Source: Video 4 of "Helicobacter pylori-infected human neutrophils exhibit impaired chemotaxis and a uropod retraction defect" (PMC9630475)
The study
The authors infect neutrophils (PMNs) purified from the blood of healthy human donors with the gastric bacterium Helicobacter pylori, and test whether and how infection affects their migration toward chemoattractants.

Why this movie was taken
It is one of a set comparing uninfected and infected neutrophils at 4 and 8 hours; this one is listed as infected cells at 8 hours after infection began (H. pylori strain NCTC11637, 5 bacteria per cell), with no inhibitor listed. Live imaging in an EZ-TAXIScan chamber, one channel, single panel, no fluorescent marker. Cells were loaded in the top chamber and 1 µl of 1 µM fMLF, a formyl peptide attractant, was injected into the bottom chamber, so the gradient rises toward the bottom of the frame. The lines and large dark shapes are not labelled. The methods give 3 images per channel per minute for 60 min; 181 frames fit one every 20 s. No clock or scale bar is visible in the frames supplied.

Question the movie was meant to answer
How do infected neutrophils behave in an fMLF gradient, in direction, speed and cell shape?

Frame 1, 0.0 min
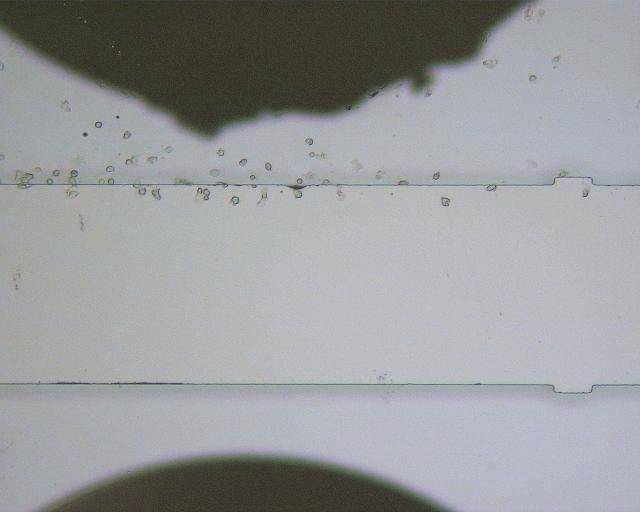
These are human neutrophils 8 hours into infection with H. pylori, waiting at the entrance to a fMLF gradient. In neutrophils generally, fMLF binds the formyl peptide receptor FPR1, and Gi signalling biased toward the higher concentration drives PI3K and Rac to build an Arp2/3-branched actin front, while RhoA and myosin II contract the rear. A responding cell therefore changes from round to polarized, with a broad front and a narrow tail, and crawls up-gradient. The shallow terrace between the two horizontal edges is the track, with cells loaded above it and attractant below. The experiment asks whether neutrophils that have carried bacteria for hours can still sense this gradient, polarize and keep moving.

At the start, most neutrophils sit in the loading area or along the terrace's upper edge, and many are round or slightly oval, as expected of cells not yet strongly polarized. About a dozen already lie just inside the edge, and a few of these are irregular or drawn out, probably early protrusion, although squeezing into the shallow gap could also deform them. Nearly all of the terrace beyond is empty, so migration can be read from this baseline. The bacteria are not resolved, and the gradient itself is invisible.

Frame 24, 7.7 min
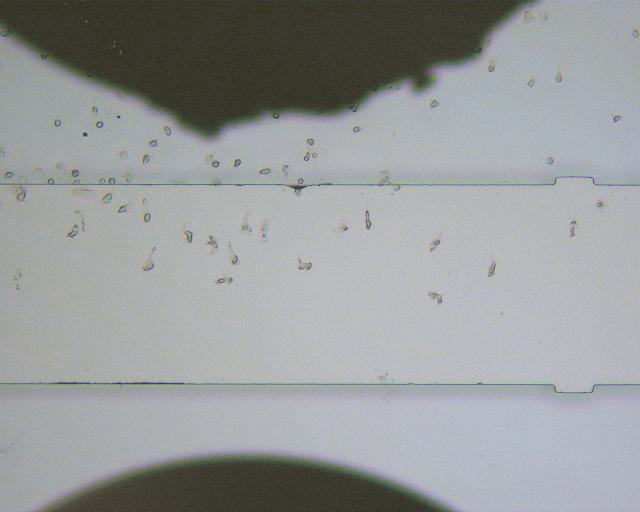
The infected neutrophils still read the fMLF gradient. The cells that began just inside the entrance have polarized and crawled up-gradient, and the farthest is now about halfway across the terrace. Most point a rounded or broad front toward the attractant and trail a narrow rear, as expected if Rac-driven actin assembly leads and RhoA–myosin II contracts behind. If the terrace is the usual 260 µm, the leader averaged roughly 16–19 µm/min.

Progress is uneven. The central group advances fastest over the first 4 minutes, then slows. Two of its cells nearly stall with their tails stretched out, probably because the rear does not let go of the surface, though a weakened front is also possible. A few advanced cells now lie sideways or look two-lobed, which suggests competing protrusions or turning. Other neutrophils have crossed the edge behind them, while many rounder cells stay in the loading area. Without the uninfected movie, neither the slowing nor the long tails can be attributed to infection.

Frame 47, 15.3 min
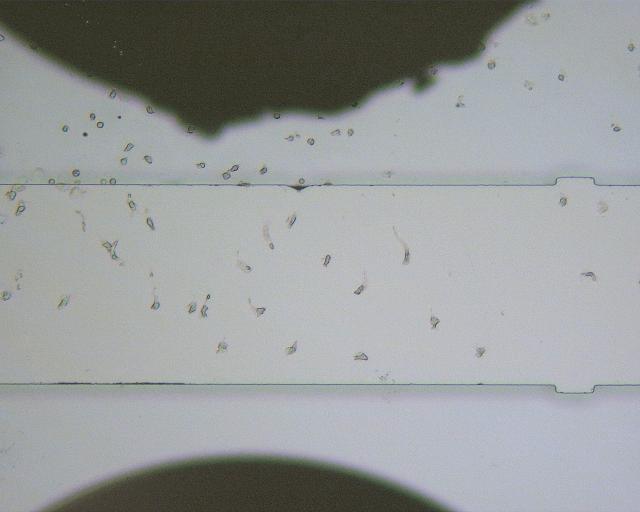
The infected neutrophils keep following the gradient, and most of the earlier stalls prove temporary. Two central cells that lay sideways or two-lobed have turned up-gradient again, so one protrusion probably won and suppressed the others. Of the two slowed, long-tailed cells, one advances again at about 6–7 µm/min, whereas the other turns pale, keeps its rear in place and only pushes a thin tip forward by some 10–15 µm. A third central cell drags a rounded knob, probably a rear still attached.

Four leaders are now just over four-fifths across, but none has reached the far edge. On a 260 µm terrace, several advanced cells average about 13–14 µm/min up-gradient. The earlier leader covers similar ground but veers sideways, making almost no forward progress in the last minute or so, so steering and motility can separate.

Followers keep crossing. One squeezes under the edge and crawls steadily, drawing out a tail of roughly 40 µm, which shows front advance outpacing rear release. Others are much slower, and rounder cells remain in the loading area. Responsiveness therefore varies between cells, whether from infection or other causes.

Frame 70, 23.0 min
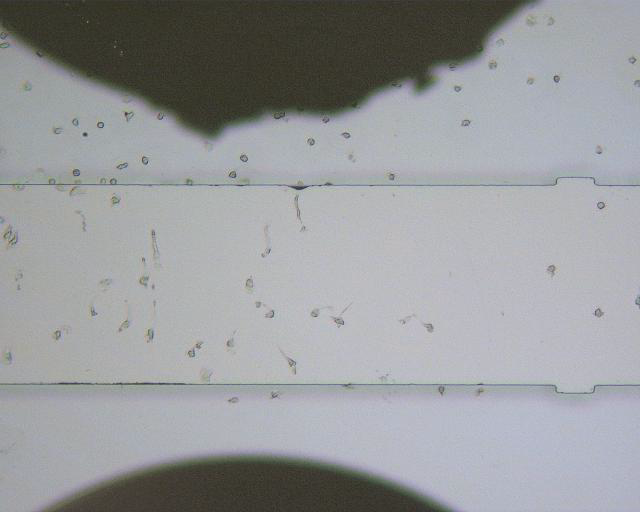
Infected neutrophils now complete the journey. The four leading cells reach the far edge by about 18 min, and a fifth joins them later. They then mostly linger there, with little further advance over 4–5 minutes. The drop into the deeper chamber probably flattens the gradient and loosens their confinement; FPR1 saturation or desensitization near the source could also contribute.

Followers show that motility and rear release vary separately from direction sensing. Two compact neutrophils cross the upper half of the track at roughly 16–18 µm/min, and one passes a pale, stretched cell that barely moves. Tethered neighbours travel at about 5–9 µm/min. One pair near the entrance advances little, and one member stretches to nearly 50 µm with its rear almost fixed while its front spreads up-gradient, suggesting protrusion without rear detachment. Another cell squeezes in under the edge and draws out similarly.

Probably adhesion turnover or rear contraction differs between cells; without the uninfected comparison, infection cannot be blamed. Many rounder neutrophils remain in the loading area.

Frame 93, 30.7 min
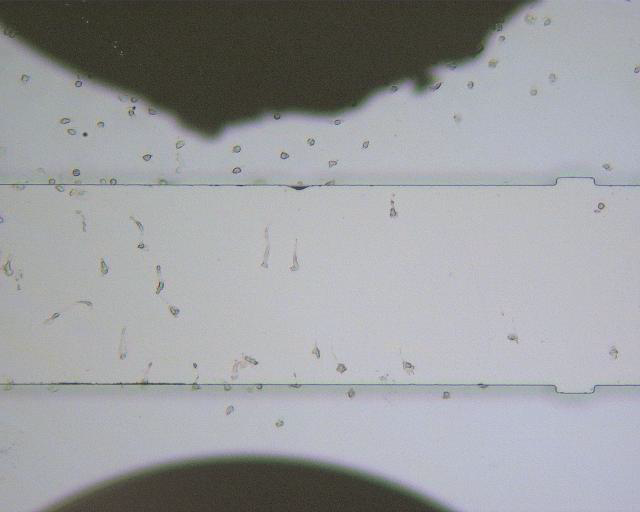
The infected neutrophils still head up-gradient, and several tethered rears now release, so slow detachment delays these cells without stopping them. The cell that had squeezed under the entrance edge stays drawn out until about 24 min, then shortens sharply, stretches again and advances at roughly 10 µm/min (assuming a 260 µm terrace). This stick-slip pattern probably reflects myosin II pulling against integrin or other adhesions until they fail. The 50 µm cell with the fixed rear also contracts and crawls on, still dragging a terminal knob. Their pale, stretched neighbour remains almost anchored.

Steering also corrects itself: an advanced cell bends into an arc at 25–27 min, then realigns toward the attractant, probably as one protrusion becomes dominant.

More neutrophils reach the far edge, some still trailing tails. Two early arrivals now creep beyond it, one at about 5 µm/min, so the exit slows them but does not abolish motility. New entry continues sparsely, and many rounder cells remain in the loading area.

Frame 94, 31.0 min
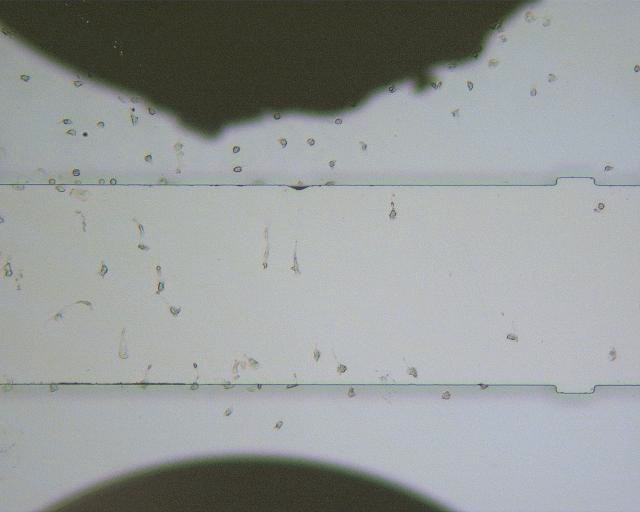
Over these 20 seconds, the infected neutrophils mainly remodel their fronts, with little net travel. One tethered cell in the upper track pushes a small protrusion sideways while its stretched rear hardly moves. Its long, pale neighbour draws a splayed front into a compact tip, and the cell beside that one spreads its front instead. Nearer the attractant, the leading end of a curved, tethered cell pulls back toward its anchored rear. Such rapid changes fit repeated extension and collapse of branched actin, with the attached rear limiting how far each push carries the body, although one interval cannot show which protrusions will last.

Release differs between cells. One near the far edge moves about 8 µm as its trailing tail becomes less evident, probably a recoil after detachment rather than sustained crawling speed. A mid-track neighbour becomes more compact but barely advances. The cells past the exit shift only slightly, and no new entry is clear.

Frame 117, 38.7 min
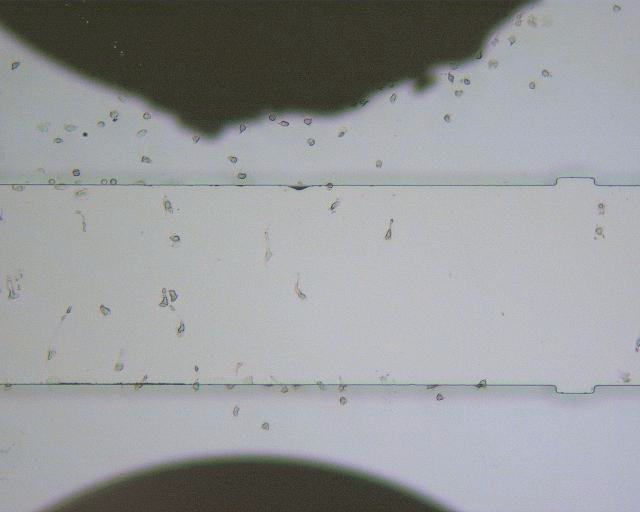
The infected neutrophils still enter and climb the gradient, and entry picks up after about 34 min. One newcomer crosses the edge near 34.7 min and crawls as a compact cell at about 16 µm/min (assuming a 260 µm terrace); at least two more follow. Eight hours of infection plus over half an hour in the chamber has therefore not exhausted responsiveness or speed in these cells.

Adhesion still limits others. One stretched cell frees its rear by 32 min, shortens, catches up with a knob-tailed neighbour and then stays beside it; contact may hinder both. The cell ahead advances until about 34.7 min, then nearly stalls on a thin tether, probably because traction cannot break the rear attachment. The long, pale cell's front retreats toward its anchored rear, whereas its neighbour moves both ends forward, at roughly 4 µm/min. The curved cell straightens up-gradient, its front drawing out a thread about 60 µm long.

Several neutrophils reach the far edge, and those beyond it gain little ground. One that had sat just past the exit slips back under the edge at about 38–38.7 min, reappearing inside as a pale, flattened body, which fits a weak directional cue there.

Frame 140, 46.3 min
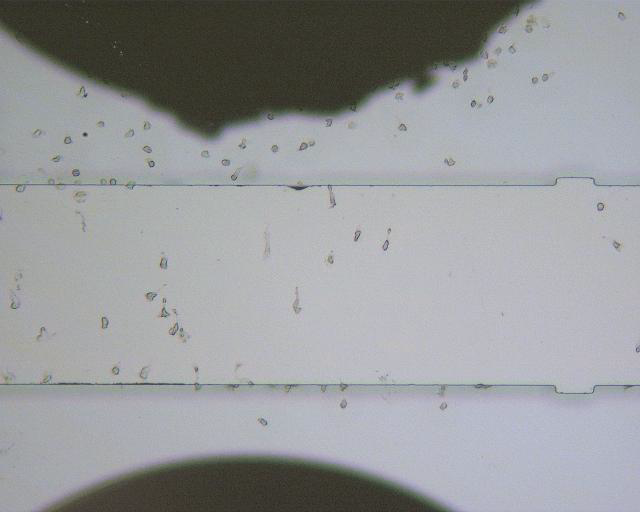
The infected neutrophils keep entering and steering up-gradient, but attached neighbours still advance little. One newcomer crosses at about 42 min and crawls at roughly 14 µm/min (assuming a 260 µm terrace). Another, ahead of it, spreads and slows at 41–44 min, then compacts and speeds up, probably as one front regains dominance. A third waits at the entrance until about 44 min, then stretches inside with its rear still at the edge.

Two followers cover about 13 µm/min until 43 min, then slow to 5–6 µm/min near or behind the knob-tailed cell. The neutrophil that had stayed beside that cell pulls ahead, so contact was no lasting trap.

The cell on the 60 µm thread gives way at its front, not its rear: between 39.3 and 40.3 min the front lets go and springs back about 25 µm, then rounds up, still tied to the anchored rear. By about 45 min the rear has been drawn in and the cell remodels as one body. This suggests that tension along a stretched cell can break whichever attachment is weaker. The pale, flattened neutrophil beside the far edge is the one that came back from beyond the exit. A second one out there also turns back to the edge at 40–43 min, consistent with a weak directional cue.

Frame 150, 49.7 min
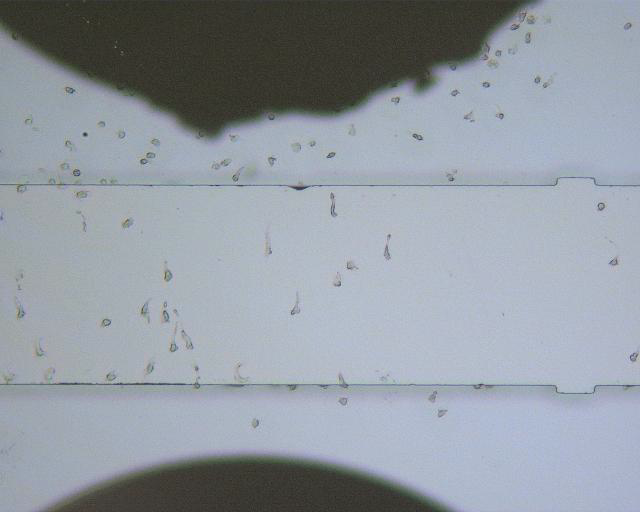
The infected neutrophils still enter and steer up-gradient, and the limit on many remains rear release. A newcomer leaves the entrance at about 47 min and crawls compactly at roughly 14 µm/min (assuming a 260 µm terrace). The newcomer that crossed at 42 min now averages about 12 µm/min. The one ahead of it, which had already spread once, turns sideways at 47.3–48 min, spreads thin, then compacts as it resumes, probably as a single front regains control. The two slowed followers near the knob-tailed cell still climb at only about 5–6 µm/min.

The cell stretched at the entrance frees its rear from the edge, yet advances only 3–4 µm/min. Two crowded neighbours pull fronts ahead of lagging rears, drawing out long tails. The pale, anchored cell only gathers its front into a denser tip, and the thin-tethered cell ahead still barely advances, so neither protrusion nor contraction has broken their attachments.

My earlier emphasis on round cells remaining in the loading area understated their activity: several change shape, and one travels toward the entrance at about 12 µm/min. Being outside the terrace therefore need not mean immobility.

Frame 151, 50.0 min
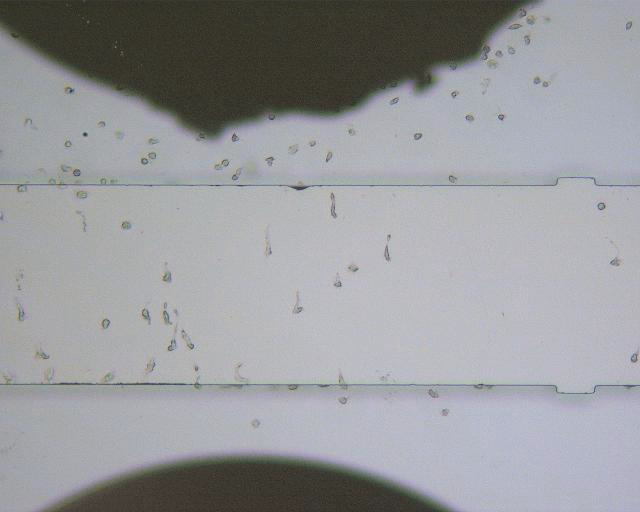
Over these 20 seconds the infected neutrophils mostly reshape, and even cells outside the terrace repolarize. In the loading area, the cell nearest the entrance pulls its long tail into a short knob while its body stays put, suggesting rear contraction without travel. A neighbour swings from lying obliquely along the edge to pointing at it. Others round up or spread, but none crosses.

On the track, the small cell that had pushed a protrusion sideways moves its body about 6 µm that way and up-gradient, becoming spindle-shaped, so this protrusion gained traction, though it steers obliquely. A splayed cell in the crowded group compacts and advances about 5 µm, whereas one nearer the exit turns sideways. The cell stretched near the entrance extends its front only slightly, its rear still fixed.

Beyond the exit, one neutrophil shifts about 6 µm back toward the edge and another moves sideways, which fits weak directional guidance there, although one interval cannot show a lasting reversal.

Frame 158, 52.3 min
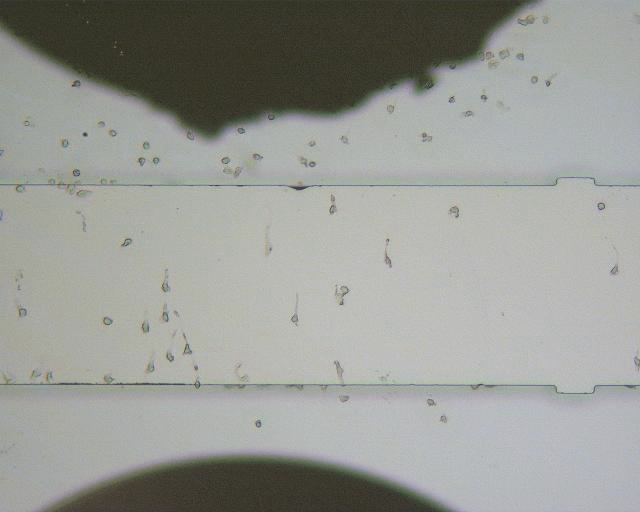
The infected neutrophils still enter and polarize, and differences in rear release continue to set the pace on the track. One cell waiting at the edge slips under by about 50.7 min and moves roughly 18 µm/min (assuming a 260 µm terrace), as fast as the early leaders. Slower cells push fronts ahead of anchored rears: several in the crowded group draw out tails, and the previously stalled thin-tethered cell gains about 14 µm while its tether lengthens.

In contrast, the cell stretched near the entrance shortens by about 51.3 min from both ends without net advance, so contraction here probably pulls back a weakly anchored front as well as the rear.

Mid-track, a cell turns up-gradient, catches its neighbour and bends against it by 52 min, so contact may be redirecting its protrusion.

At the far edge, one neutrophil extends back into the terrace, probably reversing. Two beyond the exit creep away from the edge, so the backward shift I noted earlier was not sustained as a common trend.

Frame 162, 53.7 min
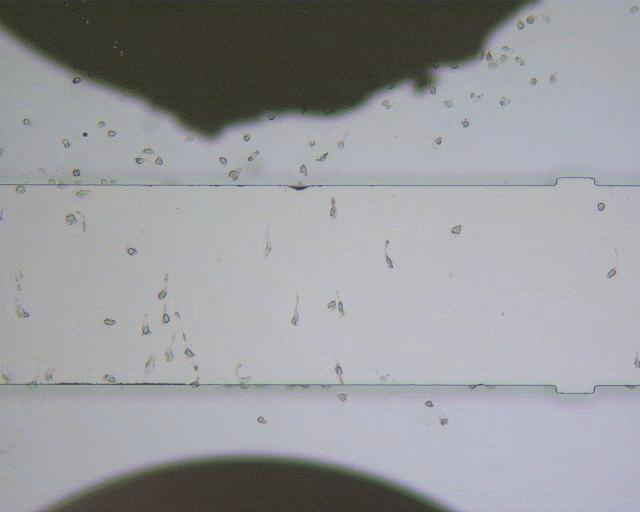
The infected neutrophils still enter and crawl up-gradient briskly, so late in the hour the fastest cells are not slowing. One leaves the cluster at the entrance by 53.0 min and is about 45 µm inside by 53.7, roughly 25–30 µm/min (assuming a 260 µm terrace). The earlier newcomer holds about 18 µm/min even as its front splays and then narrows, probably actin protrusion reshaping without loss of traction.

Mid-track, the bent cell comes free of its neighbour, and by 53.3 min they lie side by side, so contact only briefly redirected it. Attached cells gain little: the thin-tethered and knob-tailed neutrophils move only a few micrometres, and another turns obliquely while its tail thins.

At the far edge, the cell that extended back compacts inside the terrace, trailing a thin process to the edge. Its body now sits over 20 µm inside, whereas it lay on the exit side of the edge some 5 min earlier, so it has gone back down-gradient. Those beyond the exit mostly change shape in place, whereas two touching cells in the loading area separate and polarize in different directions.

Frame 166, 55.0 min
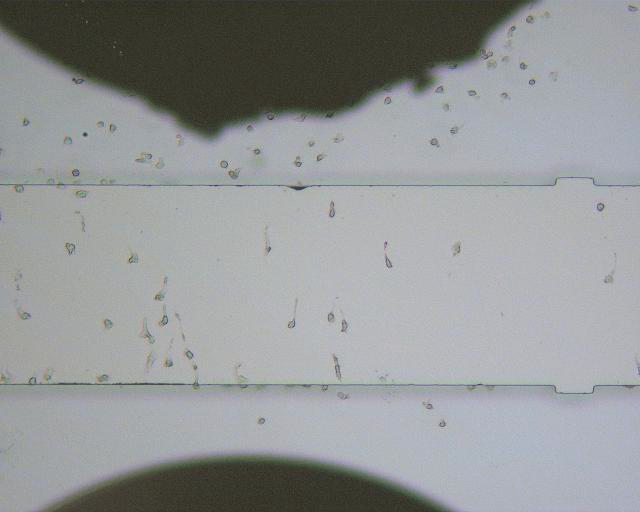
The infected neutrophils that have a freely releasing rear keep crawling straight up-gradient, with no sign of slowing late in the hour. The recent newcomer advances about 38 µm in steady steps, roughly 28 µm/min (assuming a 260 µm terrace), and stays compact, so its earlier burst was sustained. The other newcomer holds about 18 µm/min while flattening into a splayed form and narrowing again.

Mid-track, the paired cells separate as one moves ahead at about 18 µm/min and the other at 11, so neither was lastingly held by contact. Attached cells again gain little: the thin-tethered one rounds its front, the pale cell gathers its tip, and the knob-tailed cell stays put. Another cell grows a tail and slows to about 6 µm/min.

The neutrophil that came back from the exit stretches into a spindle whose tip reaches nearly 40 µm down-gradient of the edge while its body holds position. A new extension this far back favours active protrusion over simple recoil along an old tail. In the loading area, the cell nearest the entrance rounds up, backs off slightly and re-elongates, probably losing and rebuilding polarity; no new entry is clear.

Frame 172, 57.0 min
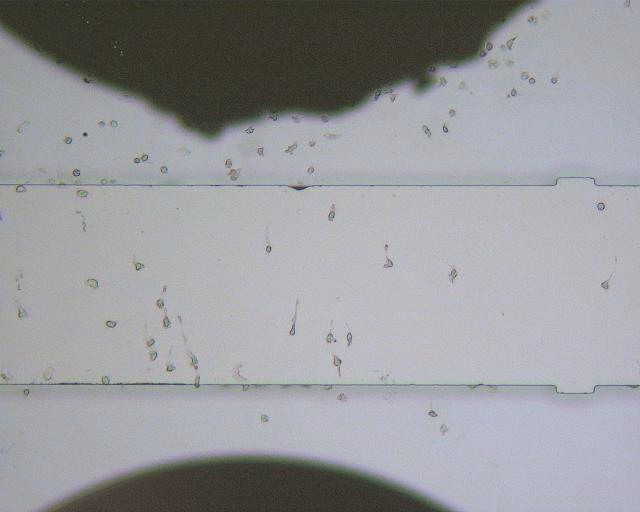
The infected neutrophils can lose direction without losing speed. The fast newcomer still covers about 27 µm/min along its path (assuming a 260 µm terrace), but veers sideways, so only about 22 µm/min is up-gradient. The other newcomer splays across the gradient, bends and narrows again while holding about 17 µm/min, probably because competing actin fronts resolve without stopping traction.

A compact cell about 70% of the way across stays put with no visible tail, although it had crawled there at roughly 9–10 µm/min before stopping near 40 min; a round one near the entrance neither polarizes nor moves. My emphasis on rear release was therefore too simple; weak protrusion, traction or signalling could also stop cells. Elsewhere tethers still limit advance: the knob-tailed neutrophil barely moves, while others lengthen their tails to gain only 7–10 µm.

In the loading area, one cell crawls to the edge as its neighbour backs off, suggesting weak guidance there. None clearly enters, but one appears to cross the far edge. The spindle inside that edge shifts its body several micrometres farther back, roughly 30 µm from where it started outside, so a neutrophil that has reached the exit can turn round.

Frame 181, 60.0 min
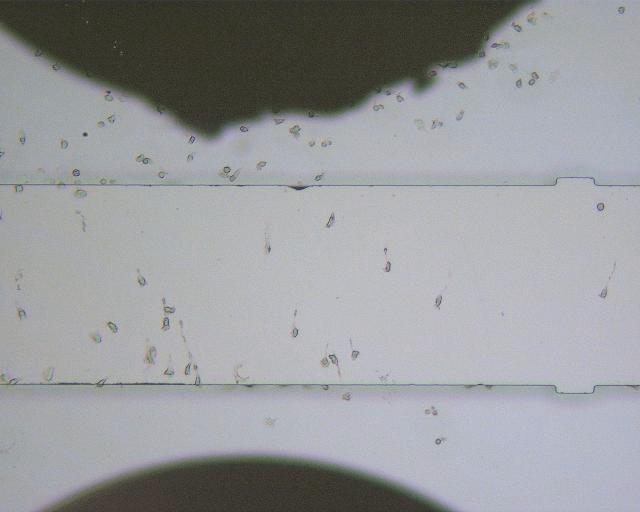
The infected neutrophils end the hour still able to steer and crawl. The newcomer that splayed across the gradient runs at about 23 µm/min until 58 min (assuming a 260 µm terrace). Its body then stalls and points sideways for over a minute, joined by a thin bridge to a pale second front. By 60 min it has compacted into that front and realigned up-gradient, probably as one actin front outcompeted the other and pulled the body after it. What I take to be the fast newcomer still averages about 24 µm/min and draws past the tailless stationary cell, so neighbours experiencing a similar gradient can behave very differently.

One mid-track cell pulls in its long tail while its front gains only about 7 µm, suggesting rear contraction without strong protrusion. The knob-tailed and thin-tethered cells, and the round one near the entrance, remain almost fixed.

One loading-area cell nears the edge, but none clearly enters. Beyond the exit, one creeps about 17 µm farther while another becomes two-lobed. Chemotaxis therefore persists, unevenly; infection's contribution needs the uninfected comparison.

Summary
In neutrophils generally, fMLF acts through FPR1 and Gi to bias Rac-driven actin assembly up-gradient, while RhoA–myosin II retracts the rear (in mouse neutrophils, losing RhoA activation leaves tails unretracted, PMC3808352). The behaviour here fits that scheme, although no molecule was imaged.

At 0 min most infected cells sat outside or just inside the entrance, many of them round. By 7.7 min the first had polarized and were crawling toward fMLF, and four reached the far edge by about 18 min. Most arrivals lingered there. Some crept beyond it, and at least three turned back toward the terrace after 38 min, two of them re-entering it, perhaps because guidance weakens at the exit.

Rear release differed between cells from the first minutes and was prominent from about 23 min. Some cells crawled compactly, some stretched and recoiled, and others stayed anchored. Entry was sparse, picked up after 34 min and continued until about 53 min, with none clear afterward. Fast, directed crawling persisted to 60 min, while many cells remained outside, several changing shape or moving there.

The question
Infected neutrophils on the terrace moved predominantly up-gradient, with brief sideways turns. Assuming the usual 260 µm terrace (PMC3882058), free-moving cells usually covered 11–18 µm/min, the fastest late entrants 24–28, and tethered cells 0–10. Shapes ranged from round or compact to polarized with a broad front, splayed, or drawn out to about 60 µm.

The movie clearly shows that these cells can chemotax. Beside the uninfected 8 h movie they do so more slowly and less evenly: uninfected cells cross as a compact wave, with the median cell about 60% across at 12 min against 37% here. Moving cells gain about 13 against 10 µm/min up-gradient in the first 20 min, and about 14 against 6 in the last 20. After 20 min, about 30% of moving or reshaping infected cells are longer than 30 µm, against about 15%. The infected 4 h movie looks closer to the uninfected one. This supports an infection effect on speed and rear retraction rather than on direction, but it rests on one movie each, and more cells were loaded in the uninfected one. The 0, 7.7 and 15.3 min frames show direction; 30.7 and 46.3 show stretching and tethering; 53.7–60 show sustained speed.

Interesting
First, one pale cell crawled in, stopped by about 4 min and kept its rear almost fixed until 60 min, while its front extended, retreated and compacted and others passed. This could mean failed adhesion turnover or weak contraction, or a dying cell. I am confident of the behaviour, not the cause. Image β2 integrin, myosin II and a viability dye, and block integrins, in infected and uninfected cells.

Second, the fastest cell I tracked entered near 53 min, outpacing the early leaders at 16–19 µm/min. Its speed is what the fastest uninfected cells reach, so it could belong to a less affected subset, or the gradient may have changed. Confidence in a trend is low, from so few cells. Track all cells by entry time, with labelled bacteria and a tracer for the gradient.

Third, splayed or two-lobed cells often realigned within minutes, probably through competition between fronts. The shape changes are fairly clear, the mechanism inferred. Image F-actin or Rac activity, then perturb membrane tension or myosin II.

